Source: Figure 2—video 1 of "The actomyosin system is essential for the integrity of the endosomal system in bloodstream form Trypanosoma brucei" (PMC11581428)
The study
The authors examine the class I myosin of this parasite, TbMyo1, and its relation to actin and to the cell's internal membranes, using light and electron microscopy, biochemistry and assays on purified protein.

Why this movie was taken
It is part of the basic description of purified TbMyo1; there are no cells in it. Full-length TbMyo1, made in insect cells together with human calmodulin, was biotinylated at its C-terminal end and fixed through streptavidin to a coated glass coverslip. Rabbit skeletal muscle actin filaments labelled with fluorescent phalloidin (rhodamine in the caption, Alexa488 in the text and methods) were added in buffer with 2 mM ATP. The bright objects are labelled actin; the myosin is not labelled. Single panel, TIRF microscopy, 22 °C according to the figure legend. Images were taken at 1 frame per second and are played at 50 frames per second; no clock is printed. Scale bar 5 µm.

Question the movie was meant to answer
What do actin filaments do on a surface coated with TbMyo1 when ATP is present, and if they move, how and how fast?

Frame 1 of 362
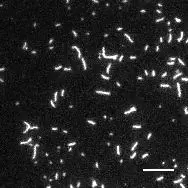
This is a cell-free gliding assay, with the motor fixed and its track free to move. TbMyo1 is a class I myosin. In other class I myosins, a single head binds actin and hydrolyses ATP, a neck stiffened by calmodulin acts as the lever, and the tail binds membrane. Here the biotin–streptavidin link at the C-terminus replaces the membrane anchor, probably leaving many heads free to reach actin in random orientations. Each actin filament is polar, so heads pulling on it should add up to a push along its own axis. Most known myosins walk toward the barbed end, which makes filaments glide pointed end first. The test is whether TbMyo1 moves actin with 2 mM ATP present, and how fast and smoothly.

At this moment the filaments are held at the surface: dozens appear sharp along their whole length within the thin TIRF layer. Most are straight rods of about 0.5–2 µm, with a few longer, bent or touching, and they point in all directions, so neither flow nor neighbours have aligned them. Phalloidin stabilises them, so growth or shrinkage is unlikely to mimic gliding. One frame cannot separate active motors from stalled heads or nonspecific sticking, nor show which end is barbed.

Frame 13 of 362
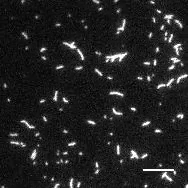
TbMyo1 is an active motor: with ATP present, the fixed heads are driving actin across the surface. A filament about 2.4 µm long near the centre has slid roughly 2 µm along its own axis, and shorter ones have moved about 1.6 µm. This file shows every fifth recorded image twice, so only 10 s have passed and the speeds are about 0.16–0.22 µm/s. Neighbours travel in different directions, and one overlapping pair has slid apart in opposite directions, so neither flow nor drift explains it. Each filament probably follows its own polarity, because randomly oriented heads can produce useful force only along one direction of the actin.

Paths curve where a leading part bends and the rest follows, as in the long filament at one edge, probably as successive heads capture and steer its free tip. Some filaments, including several of about 1 µm, have not moved. Inactive heads or nonspecific sticking could hold them. Which end leads cannot be seen with uniform labelling.

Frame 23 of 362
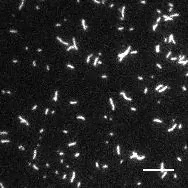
TbMyo1 keeps actin gliding continuously: filaments near the centre cover a further 1.5–2 µm in 8 s (about 0.19–0.24 µm/s), with no obvious pause or reversal. The L-shaped filament shows the mechanics best. It threads lengthwise through its own bend, so its tail now lies about where its front end was. Heads along its length probably hold it to that path, while the free front, steered by thermal bending and whichever head binds next, sets the course.

Filaments of about 1–2 µm move at similar speeds, which suggests that the heads' cycle time, more than their number, limits speed. Movers stay sharp in the TIRF layer, so enough heads probably remain bound, or rebind quickly enough, to prevent escape. Actin also joins from outside: above the centre a filament of about 1.6 µm appears whole from one image to the next and glides off, so it probably landed from solution. Crowded filaments slide apart or lie side by side while keeping separate courses.

Several filaments, some about as long as the movers, have stayed in place since the previous note. Length alone therefore does not explain their arrest; inactive, tightly bound heads or nonspecific sticking still could.

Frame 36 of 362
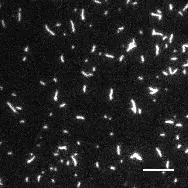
TbMyo1 keeps moving actin, and crossing filaments do little to stop it. The three touching filaments separate: two longer ones glide one way at about 0.24 µm/s while the short one leaves the opposite way. From the dense cluster near the centre, a filament about 1 µm long slides out along its axis and detaches. Fixed heads probably read the polarity of each filament separately; breakage is possible in the second case, since overlap hides its ends.

Steering is clear too. A filament about 1 µm long turns by roughly 90° as it advances about 3 µm. The bent filament has moved about one body length, its tail reaching the former position of its front, and now runs beside or over a short stationary one.

Speeds span about 0.14–0.3 µm/s, wider than in the earlier intervals. One of the slowest is about 2 µm and one of the fastest under 1 µm, so local drag from inactive heads may contribute. Several stationary filaments have not released.

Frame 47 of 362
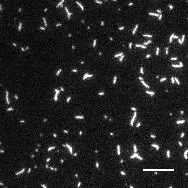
TbMyo1 heads keep pulling overlapped actin apart, and the directions of travel show that these objects were bundles of separate filaments. The densest cluster resolves into three: one glides out lengthwise, one leaves roughly at right angles to it, and a short one stays near the starting point. An apparent single rod near the centre also splits, into pieces of about 1.3 and 1 µm that leave from its opposite ends, one of them turning aside at once. Fragments of one filament share polarity and should follow the same heading, so two overlapping filaments of opposite polarity are more likely than breakage.

Moving and arrested actin can share a site. From the bent, stationary assembly near the scale bar, an arm about 1.5 µm long slides out while the other two stay in place. Probably the arrest acts on individual filaments, through inactive heads or sticking, rather than on a dead patch of surface.

Clear movers still cover about 0.17–0.24 µm/s.

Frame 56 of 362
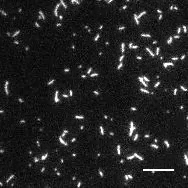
TbMyo1 heads handle each actin filament separately even where filaments meet. A filament about 1.7 µm long and a shorter one pass each other in opposite directions, at roughly 0.23 and 0.3 µm/s, without dragging one another along. A mover also slides off a motionless filament, turning steeply as fresh heads presumably catch its front, while a third glides up behind at about 0.3 µm/s. The dense cluster left of centre likewise separates into three.

Contact is not always free, though. A filament about 1 µm long approaches a stationary one at roughly 0.28 µm/s, then slows to about half that as it comes alongside. Steric contact or local drag from slow or inactive heads could do this; the frames cannot tell which.

Arrest may be reversible: one remaining arm of the assembly near the scale bar has crept out about 0.5 µm, as if its tether yielded. Several other filaments remain fixed. In this last image a filament of about 1.5 µm is suddenly present near the centre, where nothing lay before, so it has probably just landed from solution.

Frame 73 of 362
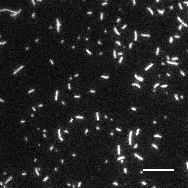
TbMyo1-driven filaments can switch between gliding and arrest, so "moving" and "stuck" are not fixed properties of a filament. The arm that had begun to creep from the assembly near the scale bar breaks free, glides at about 0.24 µm/s for some 5 s, then almost stops beside a motionless rod while its former partner stays put. The filament that had just landed near the centre glides about 2 µm in 10 s and then stays still, with no filament of its size touching it. Another, about 1.3 µm long, leaves a touching neighbour, slides some 1.5 µm and then barely creeps for the last 8 s, also alone. Contact can therefore accompany a stop but is not required. A local inactive head or sticky spot probably catches the actin, and active heads nearby may sometimes pull it loose.

Contact alone often costs little: two filaments of about 1.5 µm pass in opposite directions at roughly 0.21 and 0.28 µm/s, and a shorter one crosses a stationary filament and carries on. Several long-arrested filaments still have not moved.

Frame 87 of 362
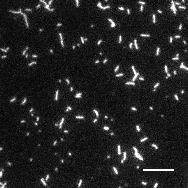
TbMyo1 keeps driving actin at about 0.2–0.24 µm/s, and encounters now reorient a filament without stopping it. A filament about 2.3 µm long near the scale bar bends as its front nears an arrested rod, then slides alongside or over it. It covers about 2.7 µm in 12 s, while the rod does not move. Heads pulling the front probably bend it, and contact may align the two, but chance capture by nearby heads could look the same.

Right of centre, a filament of about 1.6 µm glides into an overlapping cluster and crosses it at about 0.21 µm/s while another slides out of the cluster in a different direction. This again suggests that each filament follows its own polarity.

Speed is still uneven: one filament creeps steadily past a motionless short one at only about 0.13 µm/s, as expected if some heads resist. Many arrested filaments remain fixed throughout, so any release from arrest is rare or slow compared with gliding.

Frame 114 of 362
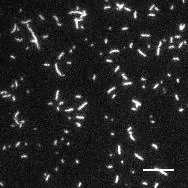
TbMyo1 keeps gliding actin without visible slowing across the field, and one arrest now ends. A filament about 1.2 µm long, almost motionless for about 15 s, begins to move and swings to a new heading, while the arrested filament beside it stays put. A single inactive head or sticky contact probably gave way to the pull of active heads; a chance encounter with a fresh head could also have tipped the balance.

Length does not prevent transport. The longest filament, over 4 µm, threads through its bend and straightens as its front advances about 4 µm, near 0.18 µm/s. Heads along it must therefore pull largely together.

Left of centre, two filaments overlap and pass in opposite directions, each at about 0.19 µm/s. The filament that slid along the arrested rod near the scale bar has cleared its end and bent away, leaving the rod in place. That weakens contact alone as a cause of arrest.

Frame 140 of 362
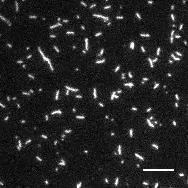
TbMyo1 still drives actin at about 0.18–0.2 µm/s, and the longest filament now shows how well its heads work together. In 22 s it advances roughly 4 µm, one body length, so its tail lies where its front was. A filament of about 2 µm to its right covers a similar distance, then its front swings by more than 45° and the rest threads round the bend, probably because newly engaged heads recapture its flexible tip.

Near the centre, a filament of about 1.5 µm advances at roughly 0.22 µm/s, meets a shorter filament coming the other way and turns steeply. It then creeps only about 0.3 µm in the last 8 s, while the shorter one leaves at near-normal speed. Collision may have deflected the longer filament, but its near-stop continues after they separate, so local inactive heads or sticking may now hold it.

Many long-arrested filaments, including the rod above the scale bar, have not moved, which rules out field drift as the source of these displacements. The held group is growing: about 50 of some 110 filaments have now kept their place for 20 s, against about 30 of 90 near the start.

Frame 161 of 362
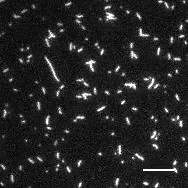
TbMyo1 still moves actin, but the longest filament meets increasing resistance. It advances about 1.3 µm in the first 7 s (near 0.19 µm/s), then only about 0.75 µm in the last 10 s (near 0.07 µm/s). Front and tail slow together and the filament grows straighter. A block at its front with heads still pushing behind should buckle it, so inactive or slow heads farther back probably hold it under tension. A filament this long samples many heads, some perhaps resisting.

Right of it, collision acts as a brief gate. A filament of about 1.3 µm stalls for some 6 s where its front meets one of about 1.5 µm, then resumes at roughly 0.18 µm/s, and the two cross. The other slows only briefly. Steric contact is likely, though local drag could contribute.

The rod near the centre looks shorter because a second filament slides along it until they overlap fully, then emerges from its other end; breakage is less likely. The rod above the scale bar stays arrested.

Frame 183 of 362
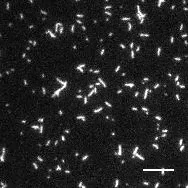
TbMyo1 frees the longest filament from its slow phase: its tail advances about 4 µm in 19 s, averaging near 0.2 µm/s with uneven steps. The drag I inferred earlier was therefore temporary, probably a few resisting heads or a sticky contact letting go. The front swings aside and then back through more than 90°, and the rest threads through a bend that stays almost fixed. Phalloidin-stabilised actin is stiff, so heads on both sides probably hold this tight curve; the front now overlaps a short filament, which obscures its tip.

Right of centre, a filament of about 1.4 µm barely moves for some 9 s, then speeds up to roughly 0.2 µm/s, another reversible hold. Elsewhere two filaments glide about 4 µm at 0.2–0.22 µm/s, so overall motor activity has not declined. One reaches the arrested rod above the scale bar without dislodging it.

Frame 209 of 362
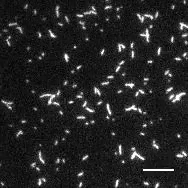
TbMyo1 keeps gliding actin at close to its earlier speed, with no sign of rundown. A filament about 1.7 µm long near the centre covers roughly 2.7 µm in 11 s, about 0.24 µm/s.

The motor pulls filaments over arrested actin without freeing it. Right of centre, a filament averages about 0.16 µm/s while turning through some 70–80°, then slides across a stationary short one. Another leaves the upper right cluster and crosses a stationary filament nearly at right angles. The heads driving the mover probably cannot pull through the obstacle, so each filament answers only to heads bound to it.

Holds remain reversible: a filament of about 1 µm barely moves for 8 s, then glides at roughly 0.2 µm/s. By contrast, the upper arm of the V-shaped pair above the scale bar slips about 0.7 µm, then stops.

The longest filament threads its tail out of the bend and straightens, then meets others. Several arms now diverge there, so I cannot tell a sharp fold from breakage or overlap.

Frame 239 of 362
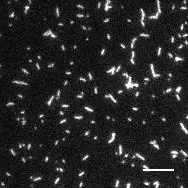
TbMyo1 keeps actin gliding at about 0.18–0.24 µm/s, and more clusters sort into separate filaments. At the folded site left of centre, a filament about 2.4 µm long slides away roughly 4.5 µm in 25 s, while a rod of about 1.7 µm stays near the junction. No piece over 4 µm emerges, and these two lengths add up to that of the longest filament, so it may have broken under opposing pulls from active and resisting heads; overlap hid the moment and an end-to-end pair cannot be excluded.

Crossing over arrested actin proves harmless: the filament crossing the stationary rod at upper right clears it and glides on at near 0.24 µm/s. A short filament then glides in from the side and meets its front, so the two together look like one sharply bent filament.

Capture and release continue together. The mobile arm of the V-shaped pair leaves its partner, which remains fixed. Right of centre, incoming filaments pile up on a long-arrested one, where inactive heads or crowding could be adding drag.

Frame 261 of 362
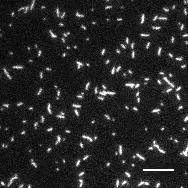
TbMyo1 clears much of the pile-up right of centre. Filaments leave along their own axes while the long-arrested rod stays, so crowding there did not form a lasting trap. One leaver, about 2 µm long, moves at roughly 0.24 µm/s and then runs into several short filaments.

One of those, about 1 µm long, had first crossed a stationary rod and kept gliding at close to 0.24 µm/s without moving it. Heads bound to each filament probably still decide its fate.

Another hold ends near the centre. A filament of about 1.6 µm, in place for about 30 s, begins to glide at roughly 0.18 µm/s with no bright neighbour touching it at release, so a resisting head or sticky contact probably let go. Nearer the scale bar, a filament of about 1.8 µm turns through roughly 90° yet keeps near 0.22 µm/s. Changing which heads hold the front can thus redirect actin without costing much speed. Motor activity shows no rundown.

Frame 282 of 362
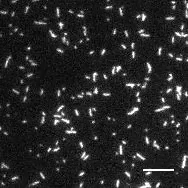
TbMyo1 still turns over steadily: a filament about 1.3 µm long near the centre passes an arrested short one and covers about 4 µm in 17 s, near 0.25 µm/s. Nearby, a filament of about 1.2 µm slides away from a touching partner that stays fixed. It averages only about 0.15 µm/s as it turns, so some of its heads may be resisting.

The tangle at the centre shows a tight turn resolving. Filaments overlap there in a loop, then one of about 1.5 µm leaves at roughly 0.24 µm/s, turns and hooks its front again, while a shorter rod stays behind. Successive heads probably steer the free tip; overlap hides who was who inside the tangle.

Below it, a filament of about 1.6 µm appears whole from one image to the next, partly over a short one, then glides at about 0.27 µm/s. It probably landed from solution and was captured by active heads within a second. The rod above the scale bar remains arrested.

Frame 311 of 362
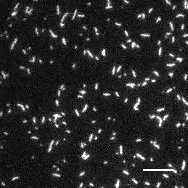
TbMyo1 again separates overlapped actin into movers and held filaments, and one mover is among the fastest so far. Right of centre, a thick rod resolves into a short arrested filament and a longer one, the recent arrival from solution, which leaves at about 0.28 µm/s for about 10 s. The mover then slows to roughly 0.1 µm/s and joins a three-armed cluster. Probably few heads resist at first, with contact or local drag acting later.

The long rod beside it was also an overlap: an arrested filament of about 1.2 µm stays. Another leaves the cluster at 0.24–0.29 µm/s, hooks through nearly 90° over one short arrested filament and reaches a second.

Above them, a short filament held for nearly 2 min is released a few seconds after another passes it, then glides at about 0.24 µm/s into the spot the passer started from. Even a very long hold is thus not always permanent. Whether the encounter helped release is uncertain, since earlier passers had not freed it.

At far left, a filament of about 2 µm advances steadily at only 0.12 µm/s, so drag can be persistent too.

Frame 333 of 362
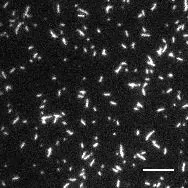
TbMyo1 dissolves the three-armed cluster right of centre completely. All three filaments leave along separate headings: two at roughly 0.19 µm/s, and the longest, about 1.9 µm, at only 0.16 µm/s as it straightens. None stays behind, so the meeting was a temporary tangle rather than a lasting trap; some resisting heads may still slow the longest one.

Nearby, two filaments pass in opposite directions, each near 0.21 µm/s, among two short arrested filaments that do not move. One mover ends up overlapping one of these. Heads evidently pull each filament by its own polarity, whatever lies alongside.

The rod left of the scale bar seems to lengthen from about 1.3 to 2.2 µm, but a second filament first forms a V with it, so overlap is more likely than growth, which phalloidin should also suppress. Left of centre, another filament glides about 4.5 µm at 0.24 µm/s into a stationary junction. The rod above the scale bar remains arrested, and movers show no rundown.

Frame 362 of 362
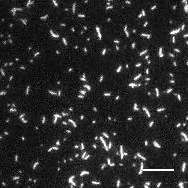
TbMyo1 is still driving actin at about 0.12–0.23 µm/s as the movie ends, so movers show no rundown over 5 min. Above the scale bar, a filament of about 1.9 µm glides roughly 5.4 µm near 0.23 µm/s and crosses an arrested rod, which stays put. Left of centre, the filament that had reached the stationary junction seems to emerge on its far side, averaging 0.18 µm/s, while the junction remains. Arrested actin is therefore passable.

A filament about 2.4 µm long appears whole from one image to the next left of the scale bar, so it almost certainly landed from solution. The heads at once slide it lengthwise at about 0.12 µm/s, later near 0.16 µm/s, as if early resistance eased.

The rod that seemed to lengthen returns to about 1.4 µm, then lengthens again after other actin reaches it, which supports overlap, not growth.

Active heads thus produce sustained axial gliding. Held actin has accumulated meanwhile: about 90 of some 150 objects have kept their place for 20 s, against about 30 of 90 near the start, probably through resisting heads or sticking. Uniform labelling still leaves the leading end unknown.

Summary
TbMyo1 heads, fixed through their C-terminal ends, cycle through ATP and push polar actin filaments lengthwise. At 0 s the filaments lie at the surface in all directions. By 10 s many have moved 1.6–2 µm, and gliding continues to the end at 301 s (the file repeats every fifth image, so its 362 frames hold 302 images). Median speed of movers, 0.16–0.18 µm/s, shows no rundown. Fronts bend and tails follow the same path, probably because successive heads capture the flexible tip. Filaments pass in opposite directions, cross, and leave clusters separately, so each probably follows its own polarity.

Held filaments accumulate: about 30 of 90 objects keep their place for 20 s near the start, about 90 of 150 at the end. Some holds last a few seconds, one about 30 s and one nearly 2 min before release; roughly ten objects stay for the whole movie. Inactive heads or nonspecific sticking could explain this. A filament over 4 µm slowed to about 0.07 µm/s near 123–133 s, then sped up. The longest-held filaments shift together by only about 0.6 µm, so slow field drift is far too small to explain gliding.

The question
With ATP present, TbMyo1 moves actin: many filaments glide continuously along their own axes. Tracked movers have a median of about 0.17 µm/s, half of them between 0.13 and 0.22, with extremes near 0.1 and 0.3 µm/s. Longer filaments are slightly slower (about 0.15 against 0.19 µm/s for those under 1.2 µm). Movement is clearly shown in frames 1–23 and still present at 333–362. Opposing neighbours (frames 13, 56 and 114) exclude flow as the cause.

The movie answers clearly that filaments move, how, and at what speed, if the stated 1 s interval holds; overlaps limit tracking, and these speeds leave out held filaments. It lacks ATP-free and myosin-free controls, so it does not itself prove ATP dependence. Uniform labelling hides the barbed end, leaving motor direction unknown.

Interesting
1. Held actin roughly triples while mover speed stays the same. Filaments may be caught one by one, by slow or calmodulin-depleted heads or by sticking, rather than all heads weakening. The accumulation is clear, the cause uncertain. Test by varying calmodulin, removing dead heads by actin–ATP sedimentation, and using motor-free surfaces.

2. Filaments turn through up to about 90°, some without an obvious obstacle (about 201–217 s), but with no preferred hand: 397 left and 392 right turns over about 1 mm of tracked path, net 0.5° per µm (95% range −1.5 to 2.4). Random tip capture fits. Elsewhere purified Drosophila Myo1D turns actin counterclockwise while Myo1C shows no preference [PMC10374968], so on this surface TbMyo1 resembles the latter. Rigid attachment and short filaments could hide weak chirality. Test on lipid bilayers with longer filaments.

3. Filaments appear whole within 1 s, on at least seven occasions (for example at 11, 46, 218 and 281 s), and some glide at once, while the same test run backwards found no abrupt departure. Active heads may capture actin efficiently and keep it, which would explain the growing crowd; crowding agents in the buffer, if any, could help. Test landing and detachment rates against motor density, ATP and crowding agent.

